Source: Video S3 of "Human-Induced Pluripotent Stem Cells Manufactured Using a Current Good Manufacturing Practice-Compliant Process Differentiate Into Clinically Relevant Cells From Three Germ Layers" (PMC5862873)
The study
The authors take two human iPSC lines reprogrammed from cord blood CD34+ cells, grow them feeder-free in a defined medium and matrix (L7), and test directed differentiation into cell types of the three germ layers.

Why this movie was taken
It is part of the cardiac differentiation tests. Line LiPSC-18R was grown as a 2D layer in a 6-well plate to near confluency, given the Wnt pathway activator CHIR99021 on days 0-2 (6 µM in the general method; the dose for this movie is not stated), then the Wnt inhibitor Wnt-C59 on days 2-4, then cardiac medium alone. This is day 11. Single panel, live transmitted-light view with no fluorescent marker, so colours do not report a label; the methods name a Nikon Eclipse Ti inverted microscope. No clock or scale bar is visible in the frames supplied; frame interval, duration and magnification are not given. Many of the file's frames are repeats. The pale blocky patch at upper left is not explained.

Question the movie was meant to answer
Do the cells in this culture show spontaneous contraction on day 11, and if so, where in the field and with what rhythm?

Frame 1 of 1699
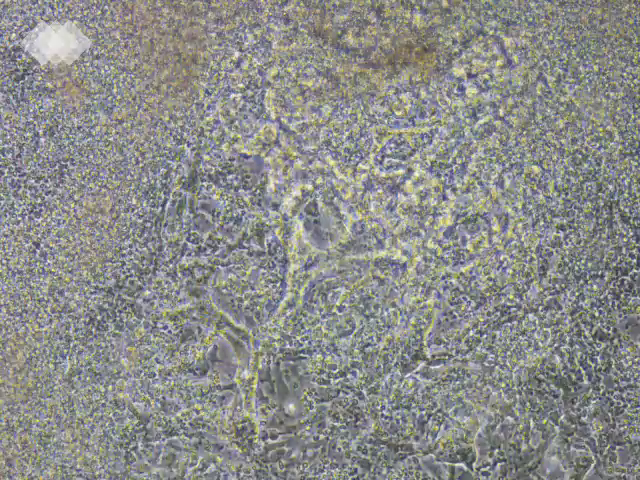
This day-11 culture is a dense, mixed sheet of iPSC derivatives that may include working heart muscle, though a single still cannot show beating. In protocols of this type, early Wnt activation by CHIR99021 drives pluripotent cells into mesoderm, and later Wnt inhibition lets part of that mesoderm become cardiac. Young cardiomyocytes can then fire without nerves: membrane pacemaker currents and calcium release from the sarcoplasmic reticulum trigger each action potential, calcium entry sets the sarcomeres sliding, and gap junctions carry the impulse to neighbours. A coupled patch therefore shortens as a unit and drags non-contractile cells along, so the test is whether tissue moves and returns repeatedly, where, and how regularly.

Here the cells have packed into a nearly continuous, finely granular layer, and through its middle they have piled up into refractile ridges and branching cords. Among the cords lie smooth, thin areas, probably flat spread cells or gaps in the thick layer, and larger flattened cells lie toward the lower edge. Such unevenness suggests several cell types, probably including fibroblast-like or other non-muscle cells, but without a marker none can be identified. The cords could be muscle strands or simply tissue gathered by tension; movement will help separate these.

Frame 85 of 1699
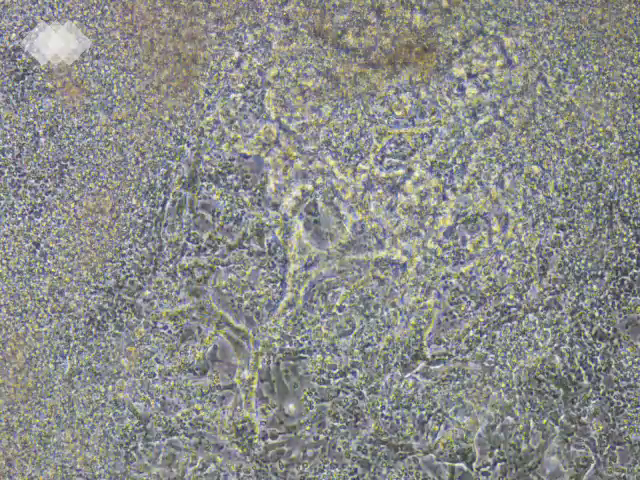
The sheet stays mechanically quiet throughout this interval, with no contraction. The refractile cords keep their branch points and spacing, the thin areas between them keep their outlines, and the granular layer beside them shows only flicker, with no coordinated shift and return.

If cardiomyocytes are present, they could be in the relaxed phase between beats, when calcium has been pumped back into the sarcoplasmic reticulum and the sarcomeres are long. They could also be contracting too weakly to drag this dense sheet, or lie outside the field. Because the file repeats frames and gives no interval, the real length of this pause is unknown.

The stillness therefore does not rule out beating, but it gives the cords' resting shape. Holding that shape fits passive tissue tension as well as relaxed muscle, so their identity stays open.

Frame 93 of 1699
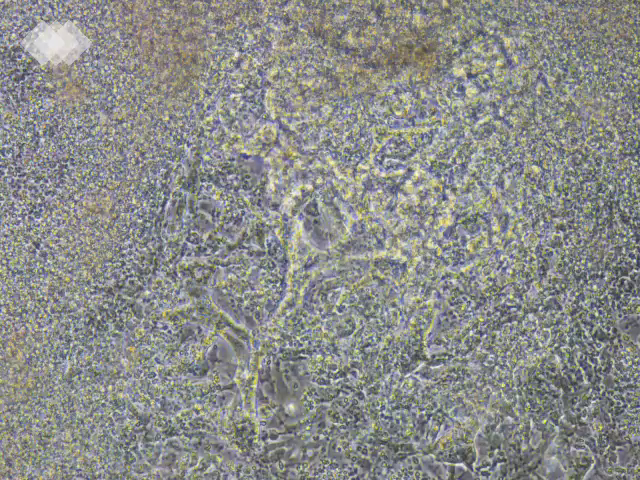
The culture still shows no contraction I can resolve. The long flattened cells and thin areas beside the cords stay essentially in place, and the branch points and spacing of the cords are unchanged, so no patch of tissue is visibly shortening and pulling its neighbours toward it.

The largest difference lies in the dense granular layer next to those flattened cells, where individual grains rearrange and look somewhat more distinct, but without a shared direction. A weak beat nearby could change this layer's thickness or tilt slightly and so alter its refraction. However, compression flicker would look much the same, so I would not count it as a beat.

Any pacemaker activity present is therefore not producing resolvable tissue movement here. A contraction would need many grains and cell edges to move together and then return, preferably more than once. Rhythm and source remain undetermined.

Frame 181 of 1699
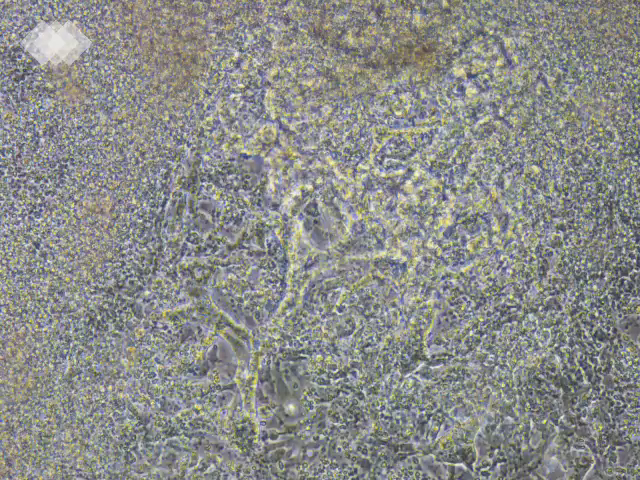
The culture still shows no resolvable contraction. The branching cords keep their junctions, and the smooth areas they border keep their shape, so any active shortening is too small, too local or too brief to show here. The short side strands and flattened cells next to the main cord differ slightly in contrast and edge sharpness, but their ends stay essentially anchored. The granular cells beside them again change without a common direction, which is no more than compression flicker could give.

In similar Wnt-modulation protocols, beating often begins at about days 8-12, so a day-11 culture may contain only small, weakly coupled foci with immature sarcomeres. If such foci exist here, stiff non-muscle neighbours and adhesion to the matrix could be absorbing their pull. Equally, these few moments could all fall between beats. The stable cords therefore still cannot be called muscle, and no rhythm can be assigned.

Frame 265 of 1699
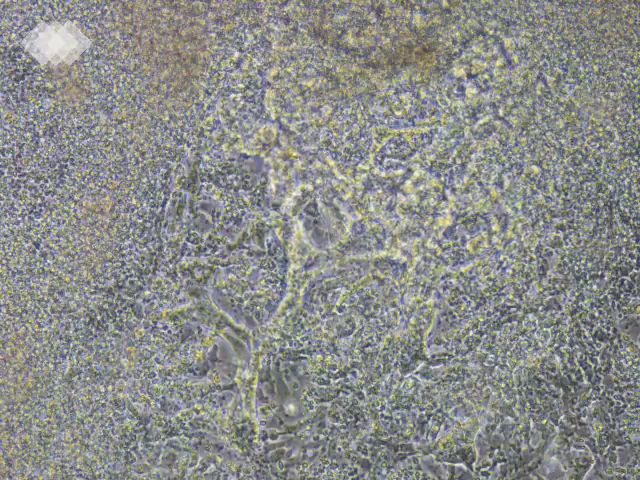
The central tissue contracts, giving the first clear beat. After a long rest it starts to shorten at about frame 229, reaches most of its excursion by 235, stays fully shortened from about 241 to 250, and is roughly half relaxed by 265. The thick head of the main cord beside the oval thin area is pulled toward the oval, while the thick tissue beyond the oval's far side is pulled back the opposite way. The two sides converge on the oval's upper rim, and the oval itself narrows slightly. The movement is less than the width of one grain, which makes it hard to see in single stills.

A fast pull, brief hold and slower return toward the starting layout are what coupled cardiomyocytes give: released calcium recruits sarcomeres quickly, and relaxation waits for calcium to be pumped back into the sarcoplasmic reticulum. The forked strands and smooth cells lower down are tugged toward the oval too, along the main cord. Both flanks start together within the time resolution, so no conduction direction can be read.

The granular layer beyond the long parallel cells and the flattened cells at the lower edge do not move, so the beat is confined to part of the sheet. Fine lines in the oval keep their arrangement, probably as folds or stress fibres in a thin layer carried by its surroundings.

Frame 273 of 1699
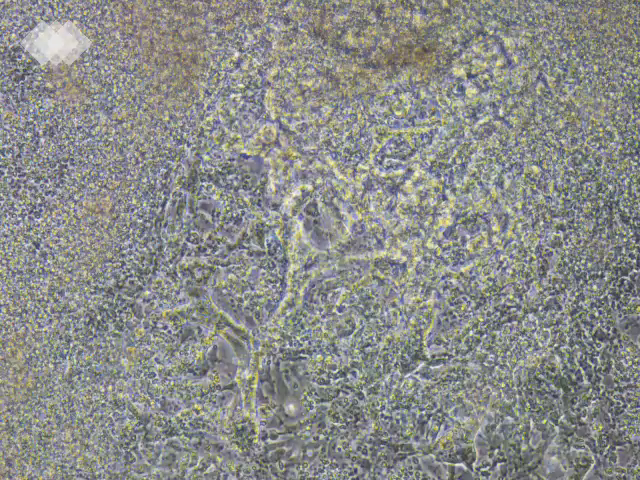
The central tissue is completing its relaxation. About half of the beat's displacement remains at frame 265 and less than a quarter by 273, as the head of the main cord slides back away from the oval thin area and the tissue on the far side returns outward. This ordered return along the path of the pull is the elastic and calcium-dependent relaxation expected after a twitch, as calcium leaves the myofilaments and stretched neighbours and matrix pull the muscle back.

The forked strands lower down also move back toward rest, lagging a little, which suggests that they were dragged rather than leading. The last step coincides with a refresh of the whole image, so the general sharpening of the granular layer and flattened cells carries no biology and the end of relaxation cannot be timed exactly. The fine lines in the oval keep their arrangement. One beat gives a site, the thick tissue around the oval, but not yet a rhythm.

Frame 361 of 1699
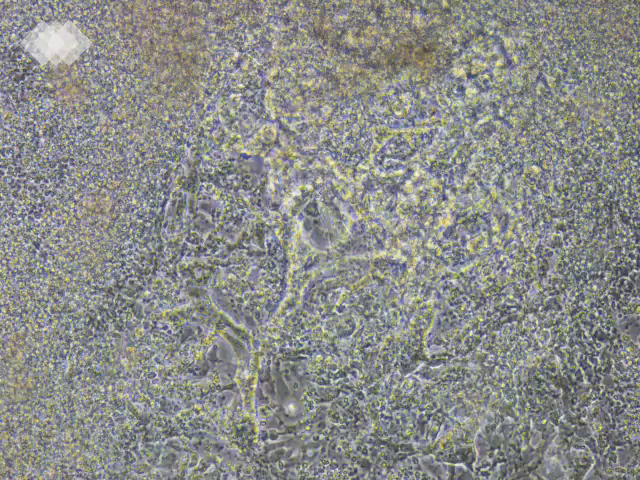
The central tissue rests after its beat. A small remainder of the displacement lies around the oval thin area and along the main cord, shrinking slowly and disappearing by the end of the interval, so the cords are back in their pre-beat layout. That full recovery shows that the shortening was elastic and reversible, not a lasting rearrangement of the sheet. The last part of the recovery comes in one step with a refresh of the image, so its slow tail may be partly a display effect and should not be read as incomplete relaxation.

The slight differences in sharpness at the oval's rim and the cord's edge belong to this recovery and refresh. The cord's lower junction, the side strands and the flattened cells beyond stay in place, and no second shortening follows. The cardiomyocytes are therefore between beats, with calcium presumably stored again and the attached non-muscle cells and matrix holding the resting shape. One beat does not give a rhythm.

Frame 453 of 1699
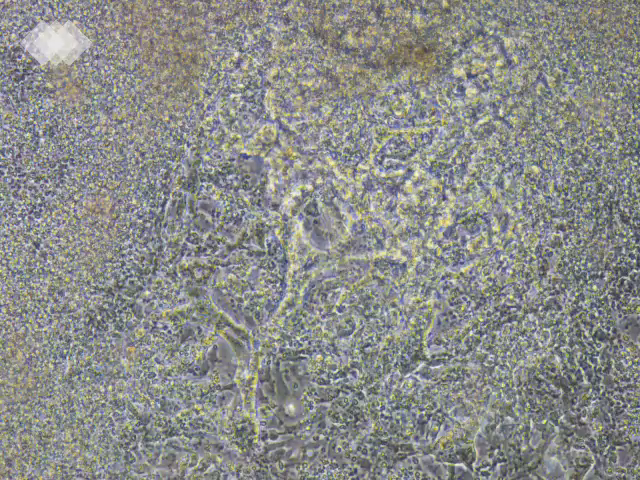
The culture stays at rest between beats, with no contraction in this interval. The only change is late, in the dense granular layer beside the cords, where grains and cell borders become crisper. The long flattened cells at its edge, the side strands and their junction with the main cord all stay in place. A contracting focus should pull hardest nearby and less with distance, yet this sharpening has no centre or direction, so it is a refreshed image and not muscle.

The oval thin area's rim and the main cord, which moved together in the earlier beat, hold their positions here. The beating tissue is therefore electrically and mechanically quiet for a period several times longer than its twitch. Slow diastolic depolarization of a small pacemaking focus could produce such a pause, though the movie reports no voltage or calcium.

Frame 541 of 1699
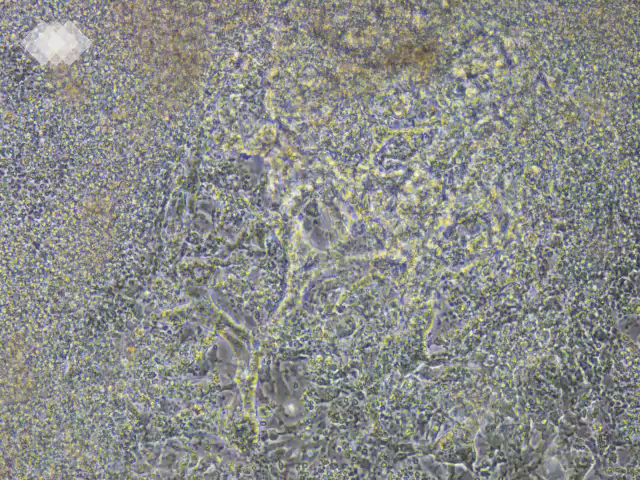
The culture remains mechanically quiet, with no contraction. The long flattened cells bordering the dense granular layer keep their spacing and alignment, and the side strands stay fixed to the main cord, as does a small round body on the smooth cell beneath them. The strands and this cell were tugged during the earlier beat, so their stillness is a good sign that the contractile tissue is at rest. The granular layer again changes only in fine texture, without a shared direction, which fits image refresh.

The cords and oval thin area in the central tissue also hold their shape, with steady tissue tension balanced by adhesion. The rest since the last beat has now lasted much longer than the beat itself, so any rhythm is slow relative to the length of the twitch.

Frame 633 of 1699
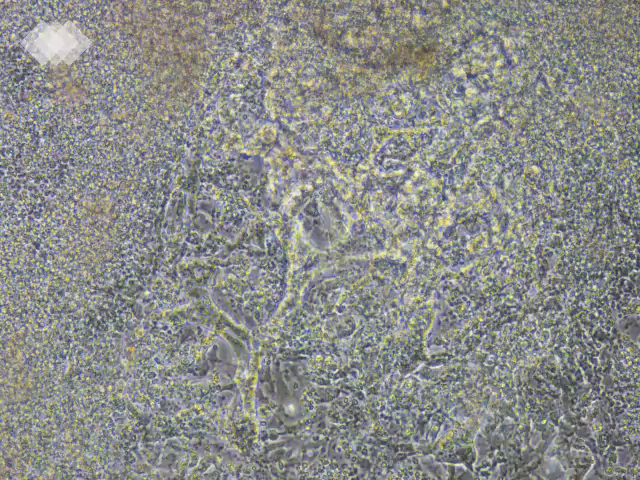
The culture is still at rest, with no contraction. The dense granular layer and its border look nearly the same for most of the interval, then grains and cell borders become crisper in a short step at the end, much as they did around frame 453. The small round body in the smooth cell beside the main cord, the side strand's attachment and the long flattened cells along the layer's edge stay in place. Shortening muscle would have drawn the strand and smooth cell toward the oval, as in the earlier beat, so a refreshed image explains the sharpening.

The oval thin area and its bordering cords keep their resting layout, with tissue tension and adhesion in balance. The beating focus is probably slowly approaching threshold or waiting for it, but without a second beat its interval is unknown.

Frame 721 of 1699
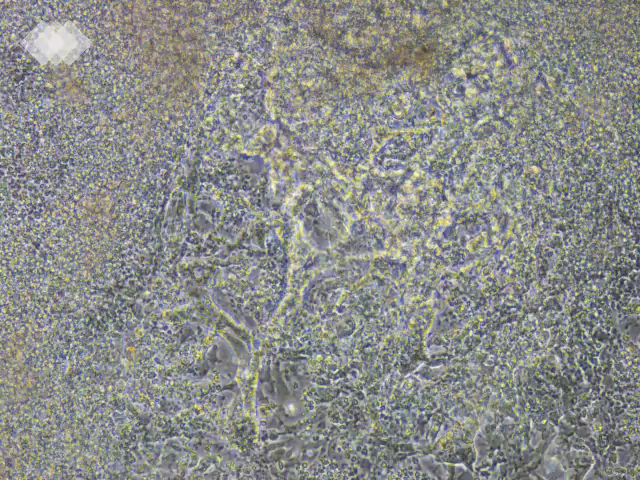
The central tissue contracts a second time. It rests for most of the interval, begins to shorten at about frame 697, is nearly fully shortened by 703, peaks from about 709 to 718, and has lost about a quarter of its displacement by 721. The pattern repeats the first beat closely: the thick head of the main cord moves toward the oval thin area, the thick tissue beyond the oval's far side moves back toward it, and the two converge at the oval's upper rim. The oval narrows slightly between them.

The same map and similar size argue that the same coupled group of cardiomyocytes fired, each cell adding force through shared junctions. The forked strands and smooth cells below are again pulled along the main cord toward the oval, while the granular layer beyond the parallel cells and the flattened cells at the lower edge stay still. The moving part is therefore a local patch with its attached neighbours. A refresh of the image at the end adds some sharpening that carries no biology.

The two onsets lie about 468 frames apart, giving a first interval but not yet a regularity. Both flanks again start together within the time resolution.

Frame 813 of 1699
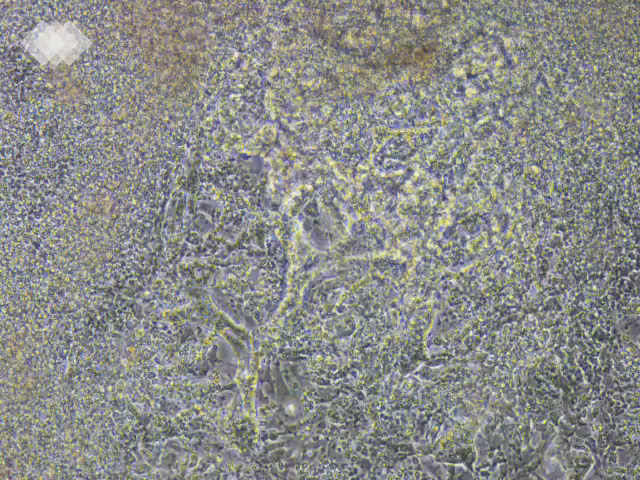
The central tissue relaxes from its second beat. About three quarters of the displacement remains at frame 721, about half by 733 and a fifth by 769, and by the end of the interval the cords have returned to their resting layout. The head of the main cord moves back away from the oval thin area, the tissue on the far side moves outward, and the oval widens again, so the pull and release run along the same path.

Relaxation takes longer than the rise, as expected when sarcomeres let go only as calcium is pumped back into the sarcoplasmic reticulum and elastic neighbours restore their length. The forked strands lower down return as well, confirming a mechanical link along the main cord. The last small step comes with a refresh of the image, which also softens the folds below the oval and the dark pocket under the cross-strand. Those folds barely move even at the height of the beat, so their smoother look should not be read as shortening.

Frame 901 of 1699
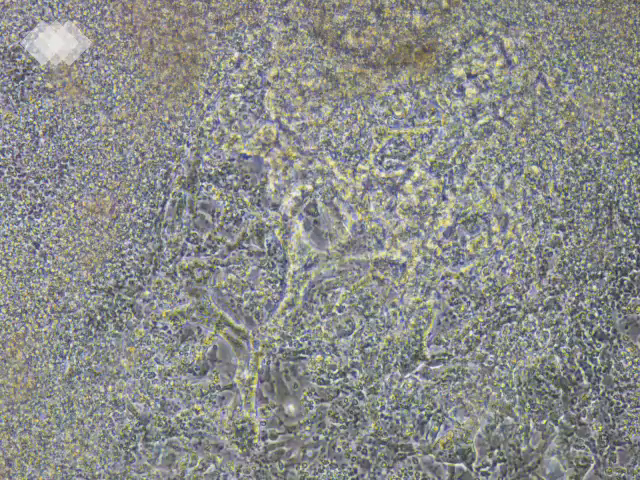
The culture is at rest again, with no contraction in this interval. The head of the main cord, the oval thin area and the tissue beyond it, which moved in both beats, now hold their positions. At the end the folds below the oval and the dark pocket under the cross-strand seem somewhat more distinct, but nothing is displaced, so this is not a late phase of relaxation.

The clearest change accompanies this step in the dense granular layer and the flattened cells along its edge, where grains and borders become crisper without a shared direction. The forked strands and smooth cells stay anchored. Such widespread sharpening is a refreshed image, not a local pull. The contractile patch is probably in its quiet phase between firings, held at resting length by adhesion and the attached non-muscle tissue.

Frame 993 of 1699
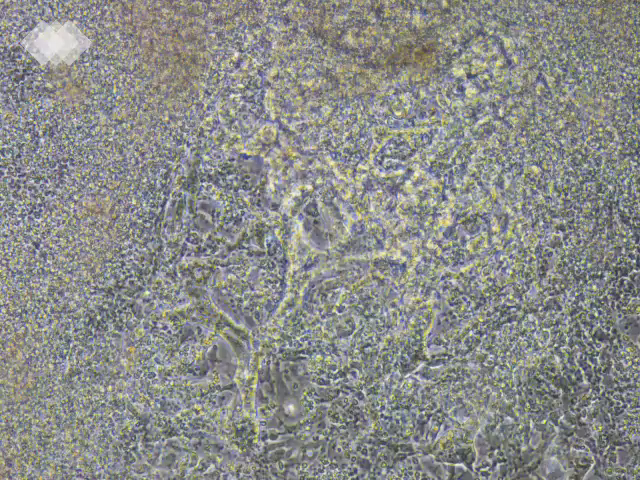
The culture stays at rest, with no contraction. Through most of the interval the tissue is unchanged, then the dense granular layer beside the cords changes in a short late step, its grains becoming crisper and rearranging with no shared direction. The long flattened cells at its edge, the side strands and the smooth cells in the fork stay anchored, so nothing is pulling on this layer. The recurring pattern of long stillness and then widespread sharpening is image refresh, and its spacing should not be read as a heart rhythm; the true beats are rarer and confined to the central tissue.

There the folds below the oval look somewhat more distinct, but the oval, its cross-strand and the head of the main cord do not shift. The beating patch is therefore fully relaxed, and the time since its last onset is still shorter than the first beat-to-beat interval.

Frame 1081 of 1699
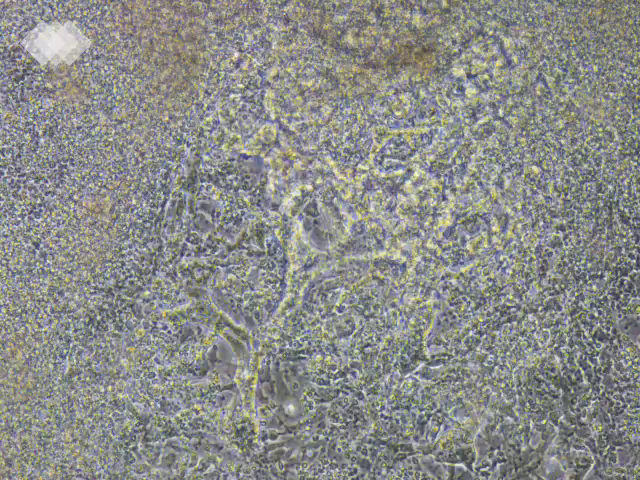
The culture stays at rest through this interval, with no contraction. The central tissue that moved in the two earlier beats holds its resting layout: the head of the main cord, the oval thin area and the tissue beyond it show no pull toward one another. Slightly softer folds below the oval and paler tissue under the cross-strand appear only with the last step, without displacement, so they are not a shortening.

The largest difference lies on the other side of the main cord, in the granular layer and around the side strands. Grains rearrange and cell borders crispen there without a shared direction, while the fork, the small dark body in its smooth cell and the long flattened cells stay anchored, as a refreshed image would give. The contractile patch has now rested for about 380 frames since its last onset, most of the first interval, and is presumably between spontaneous firings.

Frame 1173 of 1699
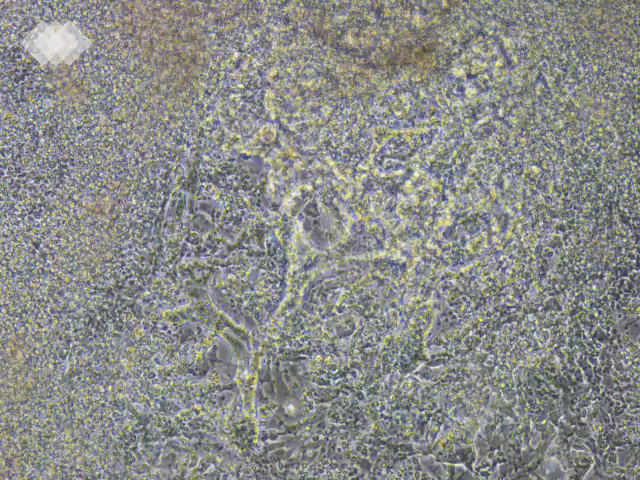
The central tissue contracts a third time and relaxes within this interval. It starts at about frame 1087, is fully shortened by 1102, stays so until about 1111, is half relaxed by about 1123 and is close to rest by 1150. The view holds one position between 1087 and 1099, so the speed of this rise cannot be judged.

The pattern matches the two earlier beats: the thick head of the main cord and the tissue beyond the oval thin area move toward each other and converge at the oval's upper rim, the oval narrows slightly, and the forked strands below are tugged along the main cord. Three repeats of one map at one site, each with pull and release, are strong evidence for a coupled cardiomyocyte patch driven by its own pacemaker activity. The granular layer beyond the long parallel cells and the cells at the lower edge again stay still, so excitation or force does not reach the whole sheet.

This onset comes about 390 frames after the second, against 468 between the first two, so the rhythm is slow and somewhat uneven. The smoother folds below the oval at the end come with a refresh of the image, after the tissue has relaxed.

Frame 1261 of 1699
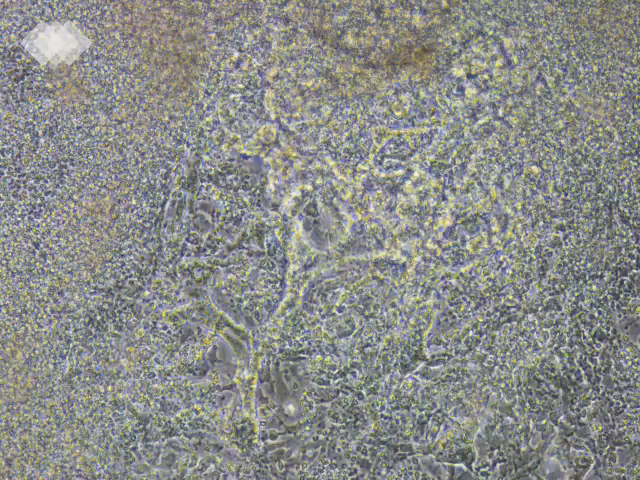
The culture is at rest after the third beat, with no new contraction. The oval thin area's rim, its fine lines, the cross-strand and the head of the main cord hold the resting layout to which they relaxed, so the shortening again left no lasting rearrangement.

The dense granular layer looks crisper late in the interval and its grains are redrawn, but without a shared direction. The long flattened cells at its edge keep their spacing, and the thin cells beside them keep their outlines, so nothing attached to this layer is being pulled; the image has been refreshed. That layer also stayed still in all three beats. Its cells are probably non-muscle, or cardiomyocytes not coupled to the beating patch, though no marker separates these.

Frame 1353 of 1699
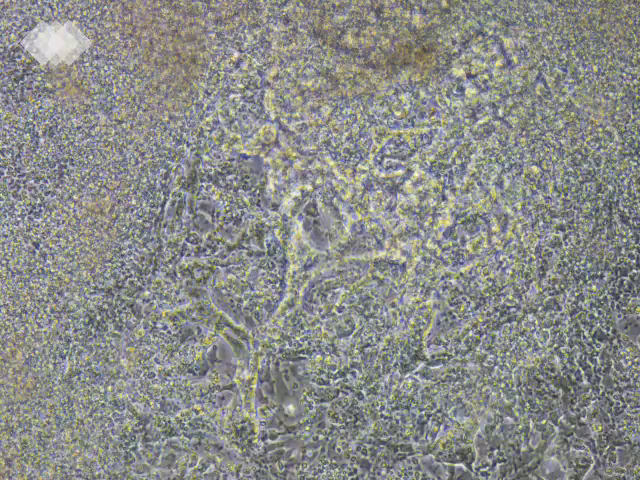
The culture stays at rest, with no contraction in this interval. The largest difference lies in the dense granular layer on the outer side of the long, parallel cells that border it. Grains there change in sharpness, mostly late in the interval, without moving in a common direction. The long cells keep their spacing, and the smooth cell beside them, with its crescent-shaped bright edge, neither shifts nor deforms, so the change is image refresh.

These long cells also stayed in place in all three beats of the central tissue. The pull therefore dies out before it reaches this border. The parallel cells may be stiff and well attached, suiting fibroblast-like cells under steady actomyosin tension, or the force may simply fade across the softer tissue between; no marker identifies them. The oval and cords keep their resting layout, consistent with the contractile patch being between firings.

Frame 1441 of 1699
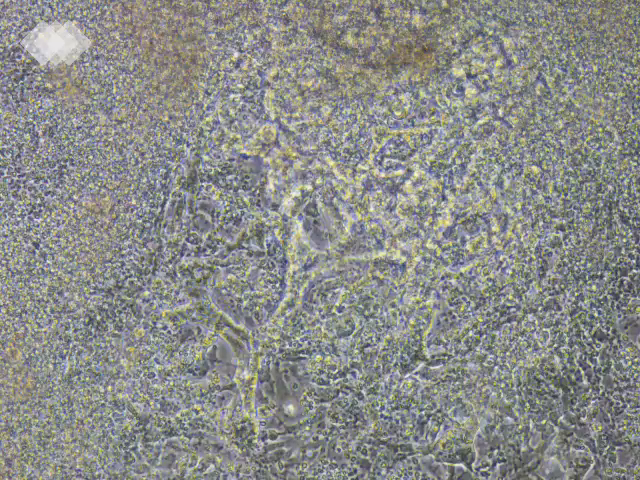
The culture remains at rest, with no contraction. It is almost unchanged through most of the interval. In a short step at the end, the side strands feeding the main cord, and the granular cells around them, become crisper and are partly redrawn. In each beat this forked cord was drawn toward the oval thin area together with the smooth cell beside it. Here the junction and the small round body in that cell stay in place, as do the free end of the side strand and the long cells bordering the granular layer, so a refreshed image explains the change.

In the central tissue, the folds below the oval may look slightly smoother, but the rim, cross-strand and head of the main cord do not move. The patch has now been quiet for about 350 frames since its last onset, still within the spread of the two earlier intervals. Adhesion and steady tissue tension hold the cords in their resting layout meanwhile.

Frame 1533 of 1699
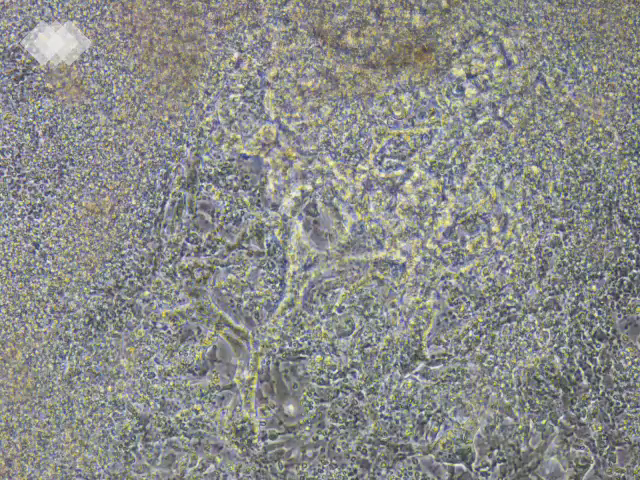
The culture shows no contraction, and the pause after the third beat is now about 445 frames from its onset, longer than the second interval though not the first. The rhythm of the central patch is therefore uneven, with no sign yet of a fourth firing. The oval thin area, cross-strand, head of the main cord and forked cord all hold their resting layout.

In a late step, the dense granular layer on the outer side of the long parallel cells is redrawn, with small dark-centred cells and their borders more distinct in places. If coupled cardiomyocytes in this layer were shortening, they should draw the parallel cells toward them and stretch the thin, crescent-edged cell behind. Instead the parallel cells keep their spacing, and that thin cell looks sharper without deforming, so the image has been refreshed. A young pacemaking focus with few or weakly coupled cells could fire this irregularly, but the movie does not show why the next beat is delayed.

